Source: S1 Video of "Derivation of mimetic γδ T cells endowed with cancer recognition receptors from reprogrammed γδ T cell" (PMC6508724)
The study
The authors reprogram human Vγ9Vδ2 T cells from blood into induced pluripotent stem cells, differentiate these with a protocol originally made for natural killer (NK) cells, and test the resulting lymphoid cells, which they call "γδ NKT cells", for surface receptors and for behaviour towards cancer cells.

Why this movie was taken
It accompanies coculture assays with many cancer cell lines. Here γδ NKT cells are cocultured with SW480, a human colorectal adenocarcinoma line, under a live imaging microscope. The picture is greyscale transmitted light in a single panel; no fluorescent marker is mentioned, and no label says which cell is which type. Numbered yellow outlines are drawn on the field at fixed positions; the paper does not explain them for this movie. The recording is described as 48 hours long; frame interval, cell ratio and scale are not given, and no clock or scale bar is visible in the frames supplied. A companion movie shows the same coculture at low cell density.

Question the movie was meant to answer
What happens to SW480 cells over time when γδ NKT cells are present, and if anything changes, when?

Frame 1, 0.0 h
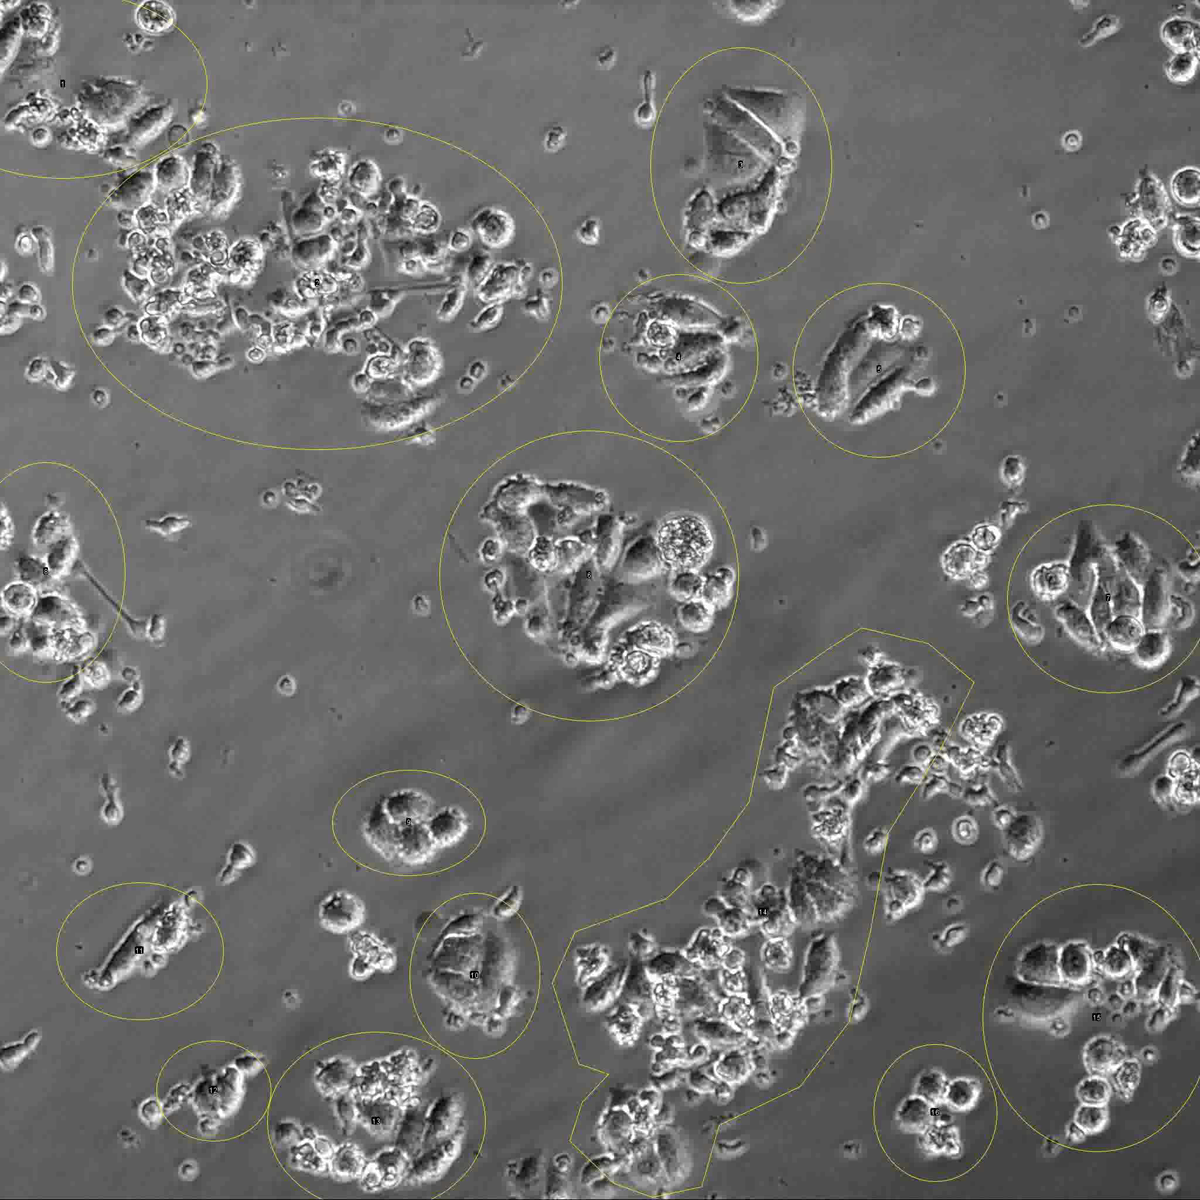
The system pairs SW480 tumour cells, which grip the dish and each other to form epithelial islands, with motile lymphoid killers. From other work, Vγ9Vδ2 receptors sense phosphoantigen stress through butyrophilins, and NK receptors such as NKG2D read stress ligands. A lymphocyte that recognises its target forms a synapse and delivers perforin and granzymes, driving the target into apoptosis or lysis. The experiment asks whether these iPSC-derived cells do this to SW480, and how soon.

With no label, I assign identity by size and shape. The large flattened or polygonal cells joined along their borders are probably SW480. The small cells scattered between islands, some round and others drawn out with a thin tail like crawling lymphocytes, are probably γδ NKT cells.

At this point many SW480 cells are still spread and attached, so much of the target population looks intact. Small cells already sit against island edges and among the crowded clusters, so contact has begun, though a still frame cannot show killing. Some larger cells are round and smooth, which could be mitosis or loose attachment. Others are knobbly and granular, suggesting blebbing and death, but whether lymphocytes caused this or it predates them is unknown. The outlines probably mark islands to follow.

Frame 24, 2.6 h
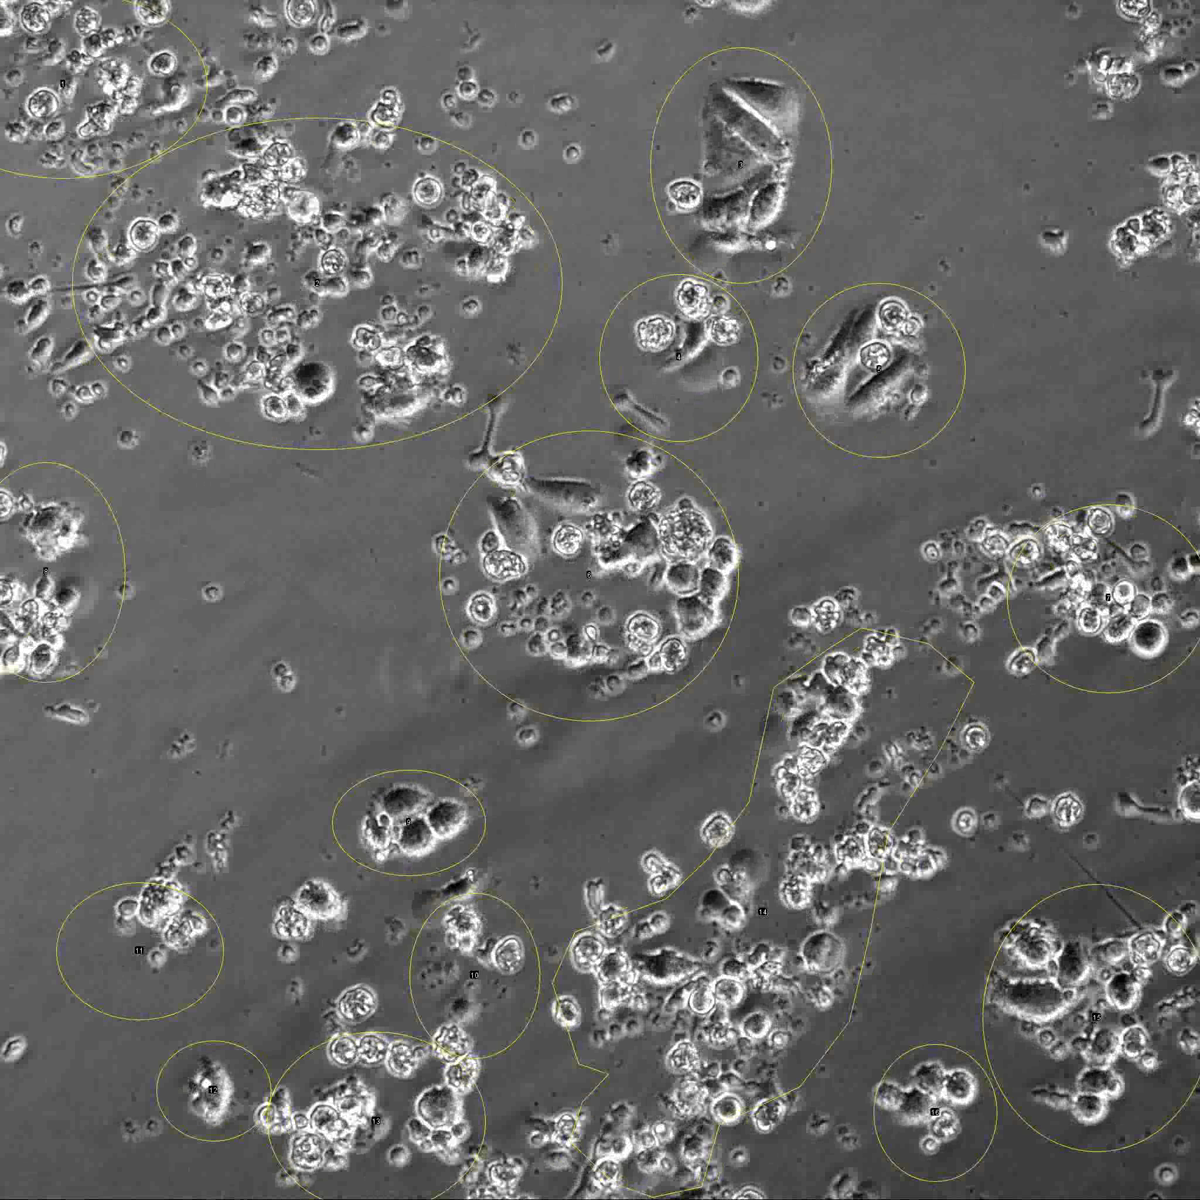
The SW480 islands are coming apart within the first three hours, one island after another. Flattened cells lose their grip on the dish and on each other and become round, knobbly, granular bodies. A small island above the central one begins collapsing within the first hour, the spread island at right has balled up by about 1.3 h, the central island then opens in its middle, and a lone elongated cell holds until about 2.1 h before rounding.

This fits apoptosis, in which caspases cut adhesion and cytoskeletal proteins and actomyosin contraction drives blebbing. Probable γδ NKT cells lie among the failing cells, so granzyme delivery is a likely trigger. Single hits cannot be resolved, though, and some small bodies may be tumour fragments.

Losses differ even between neighbours in one island. The upper flat island keeps most of its cells, but one at its edge rounds up by about 1.5 h. The smooth-celled rosette loses one of its four cells, which turns knobbly between 2.1 and 2.6 h while the other three stay joined. That patchiness argues against a uniform insult such as light damage, but without a tumour-only control it does not prove killing by lymphocytes.

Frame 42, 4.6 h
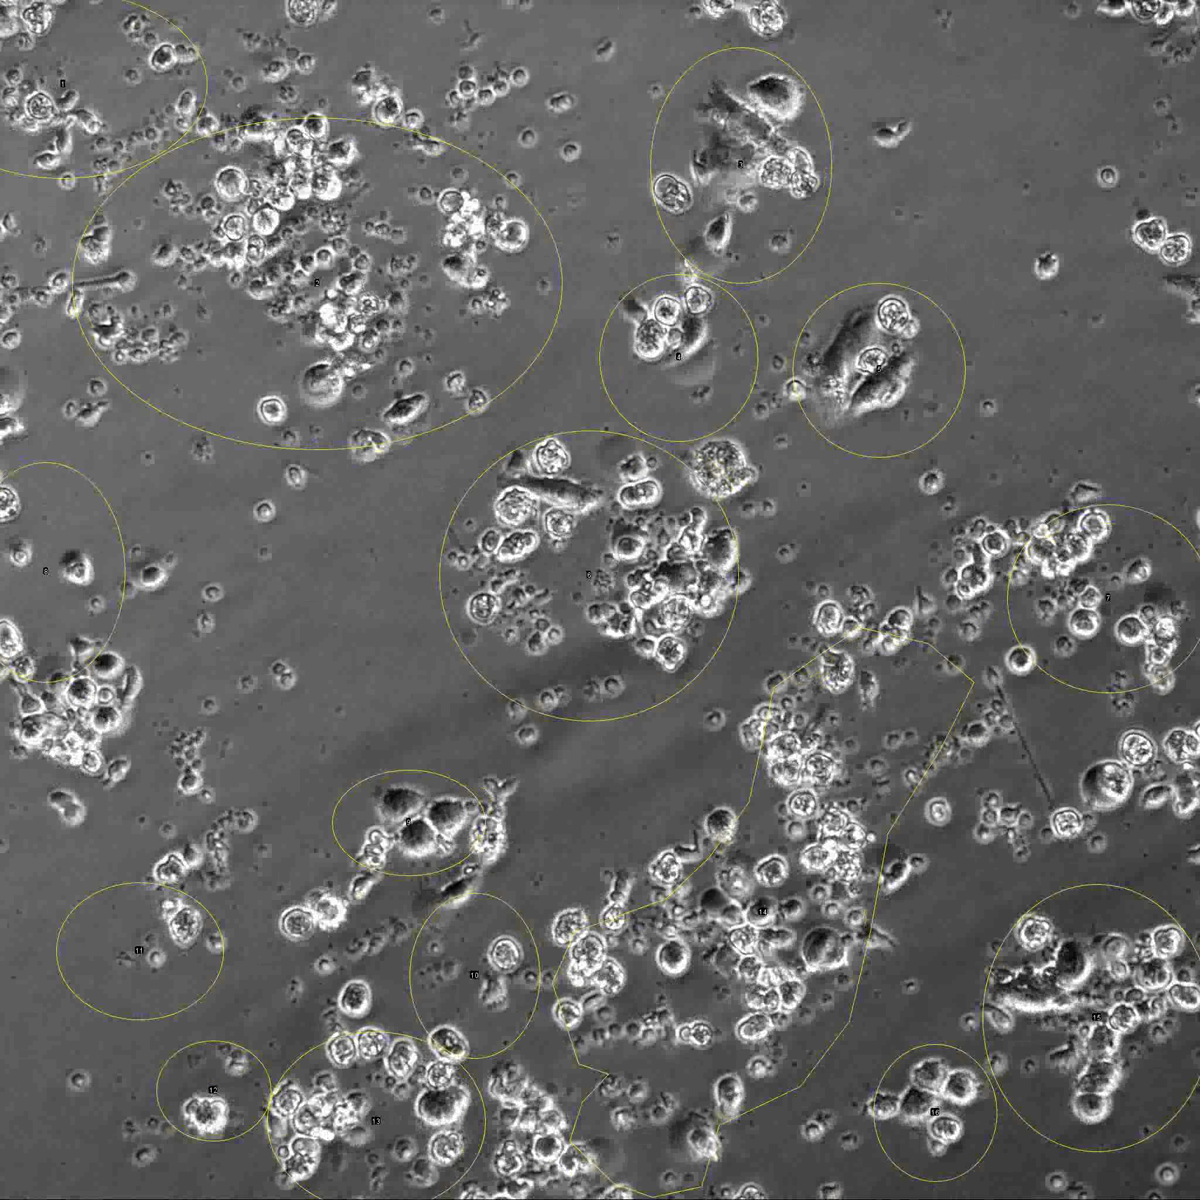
The collapse now reaches a holdout, so the upper island's earlier survival was delay, not resistance. Its lower SW480 cells retract and turn granular between about 2.8 and 3.5 h. The small bright bodies along that edge emerge from the shrinking cells, so most are probably blebs and fragments. Between 3.9 and 4.6 h the remaining sheet shrinks and tears into a ragged remnant, a rounded cell and knobbly bodies. A few small cells, some elongated like crawling lymphocytes, touch the island beforehand, which would fit attack, but the hit itself is unseen.

Cells that have lost their grip on the dish move as clumps: the cluster at the left edge slides out of its outline, and the central island's smooth-celled rim compacts into a granular mass. Crawling γδ NKT cells probably tug these clumps, although passive drift could contribute.

At the rosette, three smooth cells persist. The granular body on one flank is what remains of the fourth cell, and the one on the other flank arrives from the failing island below by about 3.9 h. A pair of small bright bodies also settles against the lower smooth cell. The flat pair beside the upper islands still holds. Exposure probably differs between islands, but intrinsic sensitivity could too.

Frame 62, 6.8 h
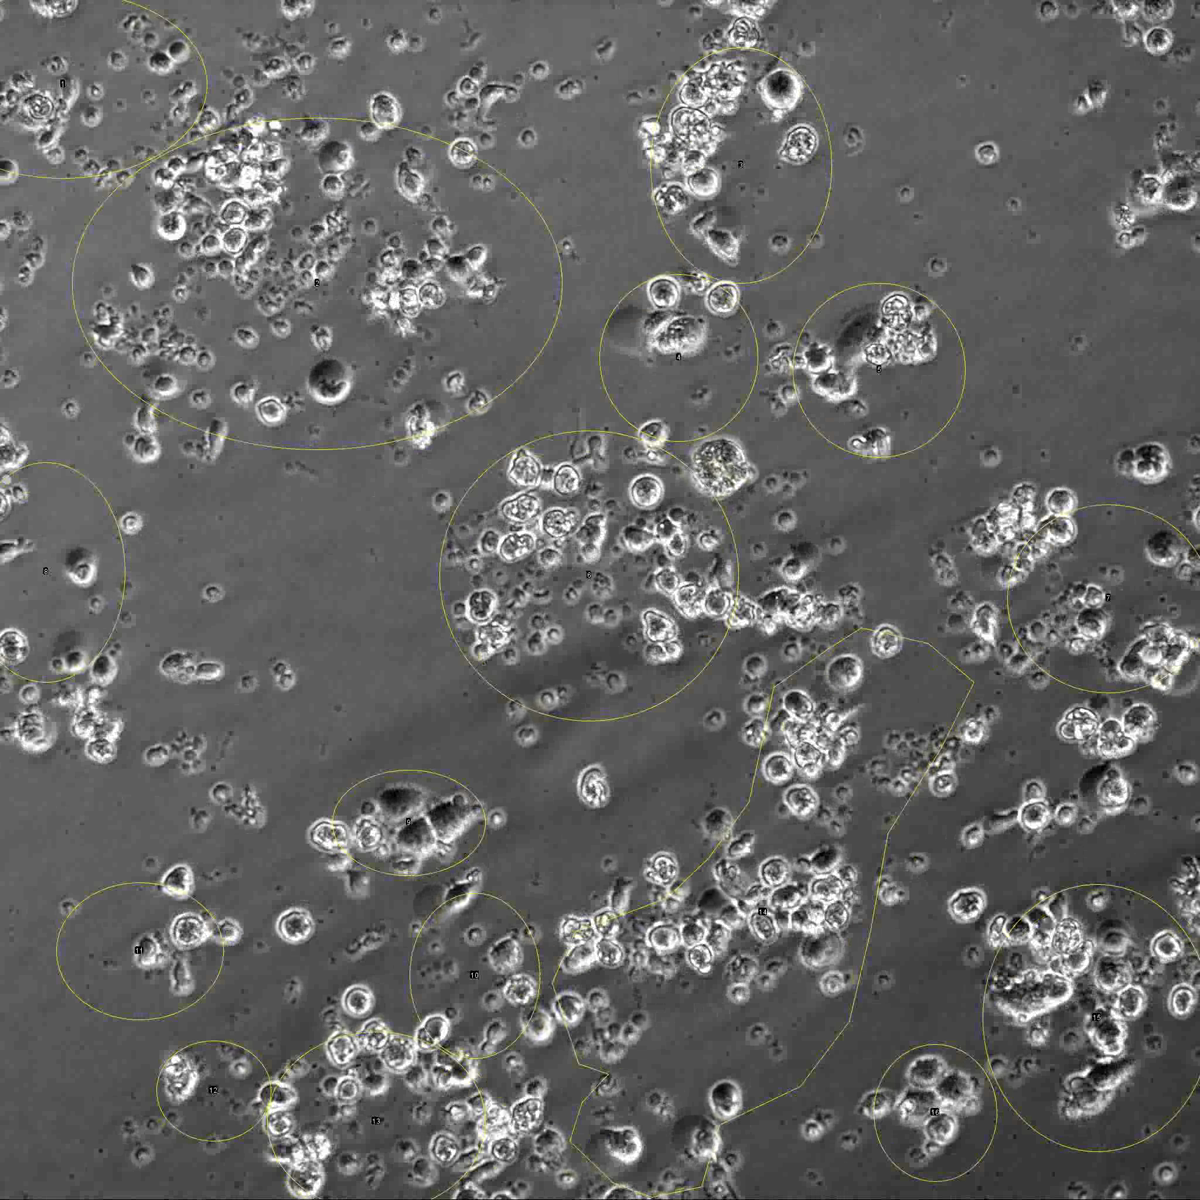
Most of the remaining flattened SW480 cells are now giving way, and the tumour population is turning from attached islands into loose clumps of dying cells. The flat pair beside the upper islands narrows from about 5 h and breaks up around 6 h, leaving knobbly bodies around a small smooth remnant. The upper island's torn sheet is gone by about 6 h, and its debris gathers into a clump.

Some bodies carry smooth, pale balloons, for example below the upper island. This is probably membrane blistering as volume control fails, from late apoptosis or perforin damage.

Detached clumps keep splitting and merging: the central mass breaks apart and part of it leaves its outline. Crawling lymphocytes probably pull on them, though drift could add to this.

The rosette still keeps three smooth, joined cells, even though several small round cells, probably γδ NKT cells, now sit against them and one small pair has stayed on the lower cell for nearly three hours. Contact alone therefore does not bring quick death here; perhaps these cells have not engaged, or a target needs several hits. The granular body on the right flank has moved away, so it was mobile debris rather than a lasting attacker.

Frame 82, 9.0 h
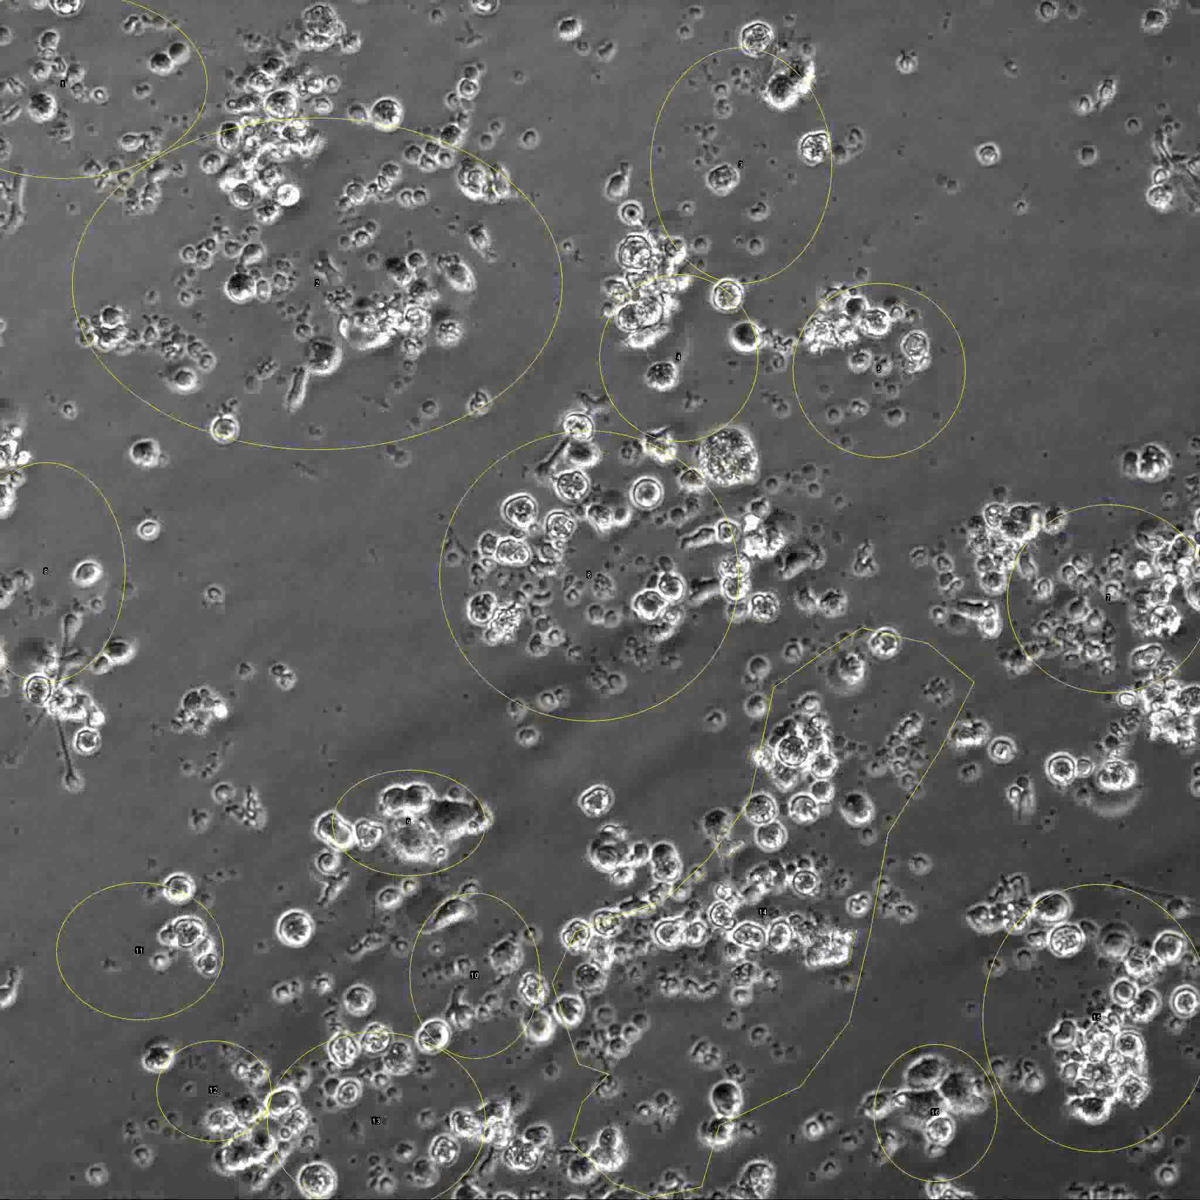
The tumour cells have mostly lost their attachments and their loose material is regrouping, yet one SW480 cell in the rosette divides. Its upper cell rounds from about 7.7 h, is a smooth, bright-edged sphere by 8.1 h and is pinched into two similar lobes by 9.0 h, which is mitotic rounding and division rather than death. A tumour cell with small cells against its island can thus still cycle, and roundness alone is not a sign of killing. Its lower neighbour turns granular at 8.8–9.0 h, where a small bright pair has sat for hours; that fits attack, but no hit is resolved. The right-hand member and a second smooth-celled group near the lower right still hold.

Several pale membrane balloons on dying cells fade or vanish, including those on the former flat pair. That probably reflects rupture or leakage, the step from apoptosis to secondary necrosis, although no permeability dye confirms it.

The clump from the upper island moves mostly between 7.2 and 7.9 h, down to two round cells at the edge of the small island above the central one; these barely shift until it reaches them. By 9.0 h, long-tailed cells radiate from the left-hand clump. Both favour traction by crawling cells, probably γδ NKT cells, over uniform flow, but motility alone does not show killing.

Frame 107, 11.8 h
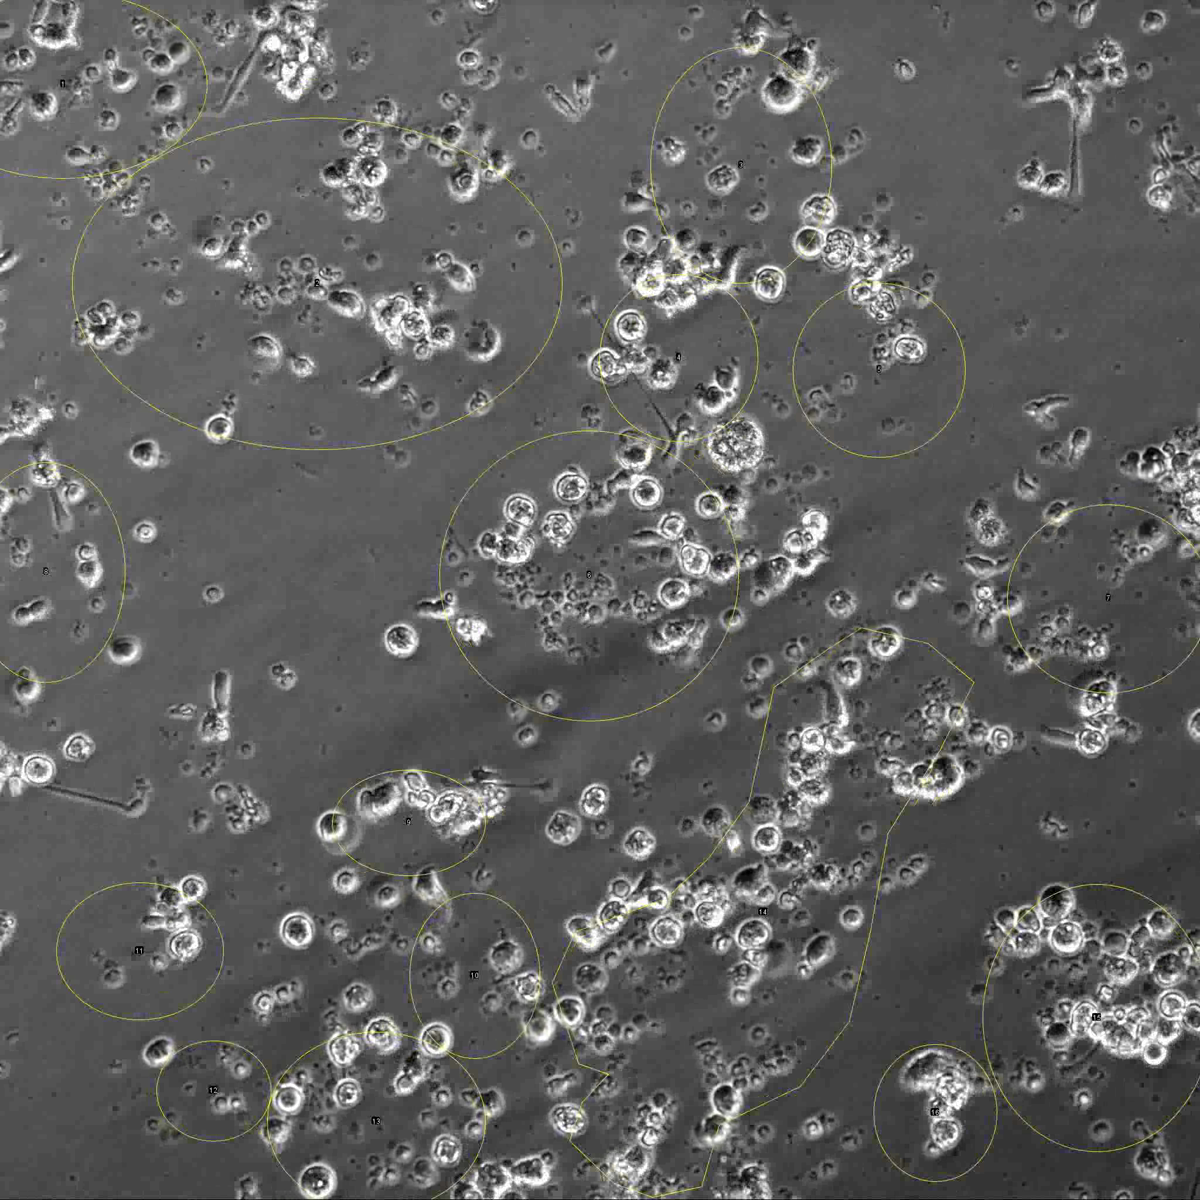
The last two SW480 strongholds now fail, and newly divided cells are not spared. In the rosette the lower cell has blebbed into a granular mass by 9.5 h. The two daughters of the dividing cell separate by about 9.2 h, stay smooth to about 10.1 h, and then bleb and fragment between 10.6 and 11.5 h. The right-hand cell rounds at about 10.4 h and is granular by 11.5 h, leaving a loose string. The island's long survival was therefore delay rather than resistance. The smooth lower-right group starts to turn granular at 10.7–11 h and by 11.8 h is reduced to a crescent above granular bodies. Loss of adhesion followed by fragmentation fits apoptosis; probable γδ NKT cells are nearby, but no individual hit is resolved.

Motile cells keep redistributing the loose material. Below the right-hand island, one clump appears to travel steadily past round cells that barely move, and several clumps now bear long, straight shafts. Traction by crawling γδ NKT cells is likely, although some shafts could be tumour retraction fibres, so reading tails as lymphocytes is tentative. The right-hand island's area empties mainly as clumps leave it, which is not evidence of digestion.

